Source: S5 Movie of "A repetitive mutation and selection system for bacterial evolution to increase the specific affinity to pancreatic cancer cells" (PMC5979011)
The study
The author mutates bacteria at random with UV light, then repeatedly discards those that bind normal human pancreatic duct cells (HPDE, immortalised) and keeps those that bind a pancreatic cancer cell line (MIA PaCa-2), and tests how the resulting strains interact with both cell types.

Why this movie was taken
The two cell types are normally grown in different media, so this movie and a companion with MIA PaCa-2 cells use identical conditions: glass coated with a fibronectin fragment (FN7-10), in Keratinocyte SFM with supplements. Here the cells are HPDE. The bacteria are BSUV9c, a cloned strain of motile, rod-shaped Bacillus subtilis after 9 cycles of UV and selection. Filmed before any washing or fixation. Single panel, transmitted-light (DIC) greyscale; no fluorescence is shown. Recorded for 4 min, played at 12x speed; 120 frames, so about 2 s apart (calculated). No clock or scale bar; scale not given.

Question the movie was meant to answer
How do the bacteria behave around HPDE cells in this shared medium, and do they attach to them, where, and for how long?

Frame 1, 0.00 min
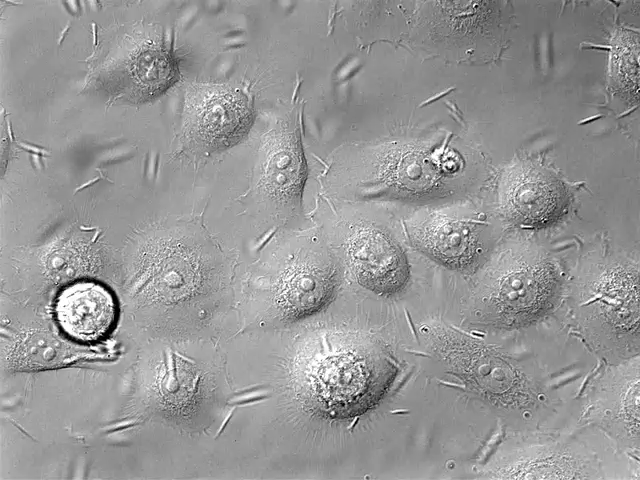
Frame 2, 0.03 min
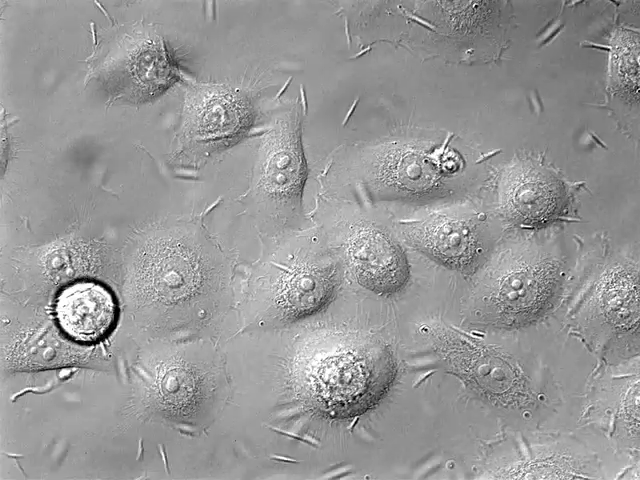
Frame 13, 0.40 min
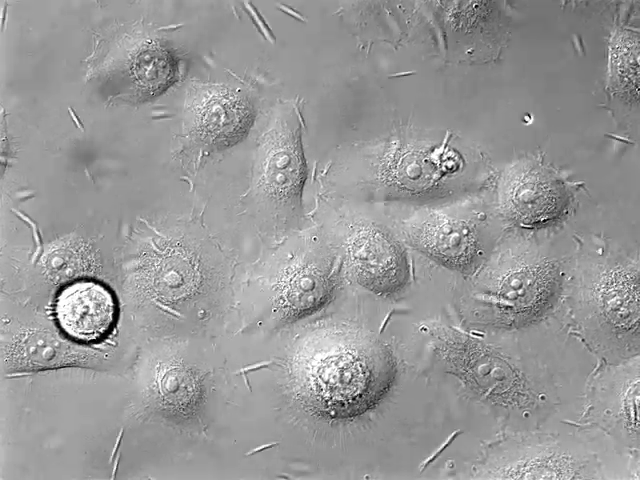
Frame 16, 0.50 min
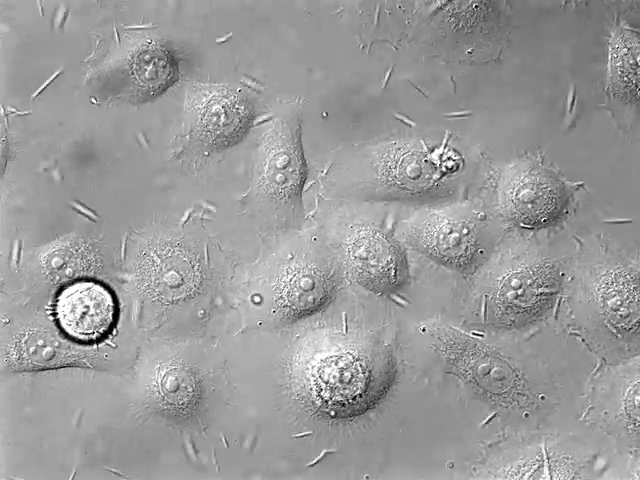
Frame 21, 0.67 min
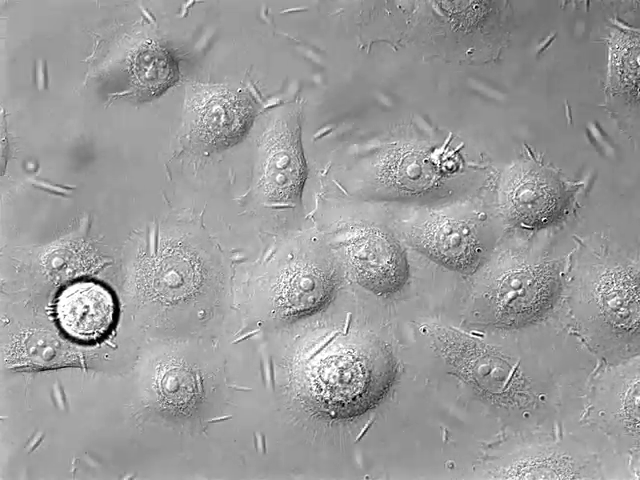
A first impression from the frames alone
Contact lifetimes look too spread out for one type of bond. Most contacts end within 2 to 4 s, yet a minority last about 32 to 105 s under the same bombardment. A single release rate set by the short visits would make minute-long holds very rare. There may be two binding modes, or a cloned strain may contain cells in different states: B. subtilis cultures are known to mix motile and less motile cells. If so, selection may have changed the fraction of sticky cells rather than the strength of every cell. The spread comes from the notes; both models are inference, and many short visits are probably mere passage.

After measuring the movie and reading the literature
Brief and lasting bacterial holds, already plotted
In this film some bacteria hold onto human cells for seconds and a few for the whole four minutes, but the source paper already plots that spread, including for the unselected parent, and the film cannot show that two kinds of bond or two kinds of bacteria are responsible.

The test that matters came out against a firm claim. If true holds start at 12 s, one release rate fits this movie's arrivals (n=7, p 0.29; n=10 with round-cell rods, p 1.0). It is rejected only when visits of 8-10 s are kept (p 0.007 to 0.02), and those may include slow passage. The list is small, hand-picked and non-blind, so neither result is strong. Sites, bonds and cell states could not be tested.

What is seen is a wide spread. Of 16 listed arrivals, 8 last 4-5 frames and 8 last 7-36 frames. A flat rod stays beside a cell throughout. One rod holds the refractile body from frame 1 to 52. The rounded cell keeps a cluster on its left for about four minutes, and other rods there stay about 39 to 57 frames.

The 2-4 s class is not established. Among fast swimmers, chains of two or three frames hardly exceed shuffled order, 63 against 53.6 and 33 against 28.8, while chains of five or more do, 15 against 3.0. Most very short visits are probably passage, as the reader suspected; motile Listeria stay near a surface for under a second.

Contact geometry may change during a hold: a rod goes from lying to standing at frame 32, and a stub is followed by a lying rod at frame 77. Two cases, with identity inferred, make variable contact plausible but do not prove it.

The source paper already measured this. S3 Fig plots periods above 2 s for mutant and parent on both cell types: most end within 1 min or exceed 4 min. The author says selection raised how often bacteria attach, not how long. Fig 5J shows the rise only on MIA PaCa-2, and Fig 6 separates removable surface bacteria from those held beneath cells. Using bars read by eye, one rate is rejected for BSUV9c on MIA PaCa-2 (p 0.007) but not in the other 3 of 4 panels, and profiles do not differ detectably (p 0.45). Film length and bacteria present at the start bias those bars.

Other movies give limited support: short and long holds by inspection in 2 of 5, unfollowed attached rods in S2, no long rod recognised in S3, S4 unjudged.

So the spread is real at its long end and in print. A changed sticky fraction has no support, and cell states are untested. Nothing new remains beyond a rate fit that does not survive a change of cut-off. Two attachment phenotypes are known in Pseudomonas for attaching rate. Interest is low.

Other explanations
1) One release rate for true holds plus fly-bys: about 0.25, raised from my first report. For: holds of 6 or more frames fit one rate; 2-3 frame visits at chance; 3 of 4 S3 Fig panels fit. Against: residents lasting all 240 s, and the fit fails if 4-5 frame visits are binding.
2) Mixed cell states in the clone (motile, sessile, injured): about 0.15 as main cause. For: known in B. subtilis generally (abstract only). Against: no positive evidence here; state cannot be seen.
3) Two distinct molecular bonds: about 0.07; no data separate it from tether number.
4) Selection raised the fraction of sticky cells: about 0.03. Unselected 168C has a similar duration profile (contingency p 0.45 across four panels, small counts of 27-31 in three panels). On HPDE Fig 5J shows little difference from parent. Fraction of the whole culture was not measured.
5) Tracking or compression artefact: rejected for the long holds seen directly; a likely contributor to 2-4 s visits.

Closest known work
Nearest, opened: PMC5979011 (the source): same strain, cells and measurement, with wild-type control; what is left is only a rate fit, which is not robust here.
PMC6029103 (opened in passages): P. aeruginosa shows two-exponential attaching kinetics from two planktonic phenotypes set by Psl; concerns rate of attaching, not dwell time on human cells.
PMC10470941 (opened in passages): motile Listeria stay about 0.5-0.6 s near the surface and prefer the cell periphery; supports passage, but does not measure bound lifetime.
PMC5491521 (not opened, abstract): attachment by many reversible tethers becomes irreversible, on glass.
PMC13277317 (not opened, abstract): motile and sessile B. subtilis states.

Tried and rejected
A check (all movies at once) returned nothing. Fixed-threshold detectors tracked filopodia, nucleoli and vesicles. A texture-adaptive detector recovered visible holds but missed rods on the bright round cell and rods absorbed in the median. Patch correlation needed visual exclusion, so its counts are not binding events and cannot compare strains. My first report's one-rate rejection omitted the round-cell rods and was tried at only one cut-off; the sensitivity run removes it for holds of 6 frames or more. The two-rate fit there is floored at the one-rate likelihood and n is 7-10, so a null result has little power. S2 and S4 were only looked at in sampled frames.

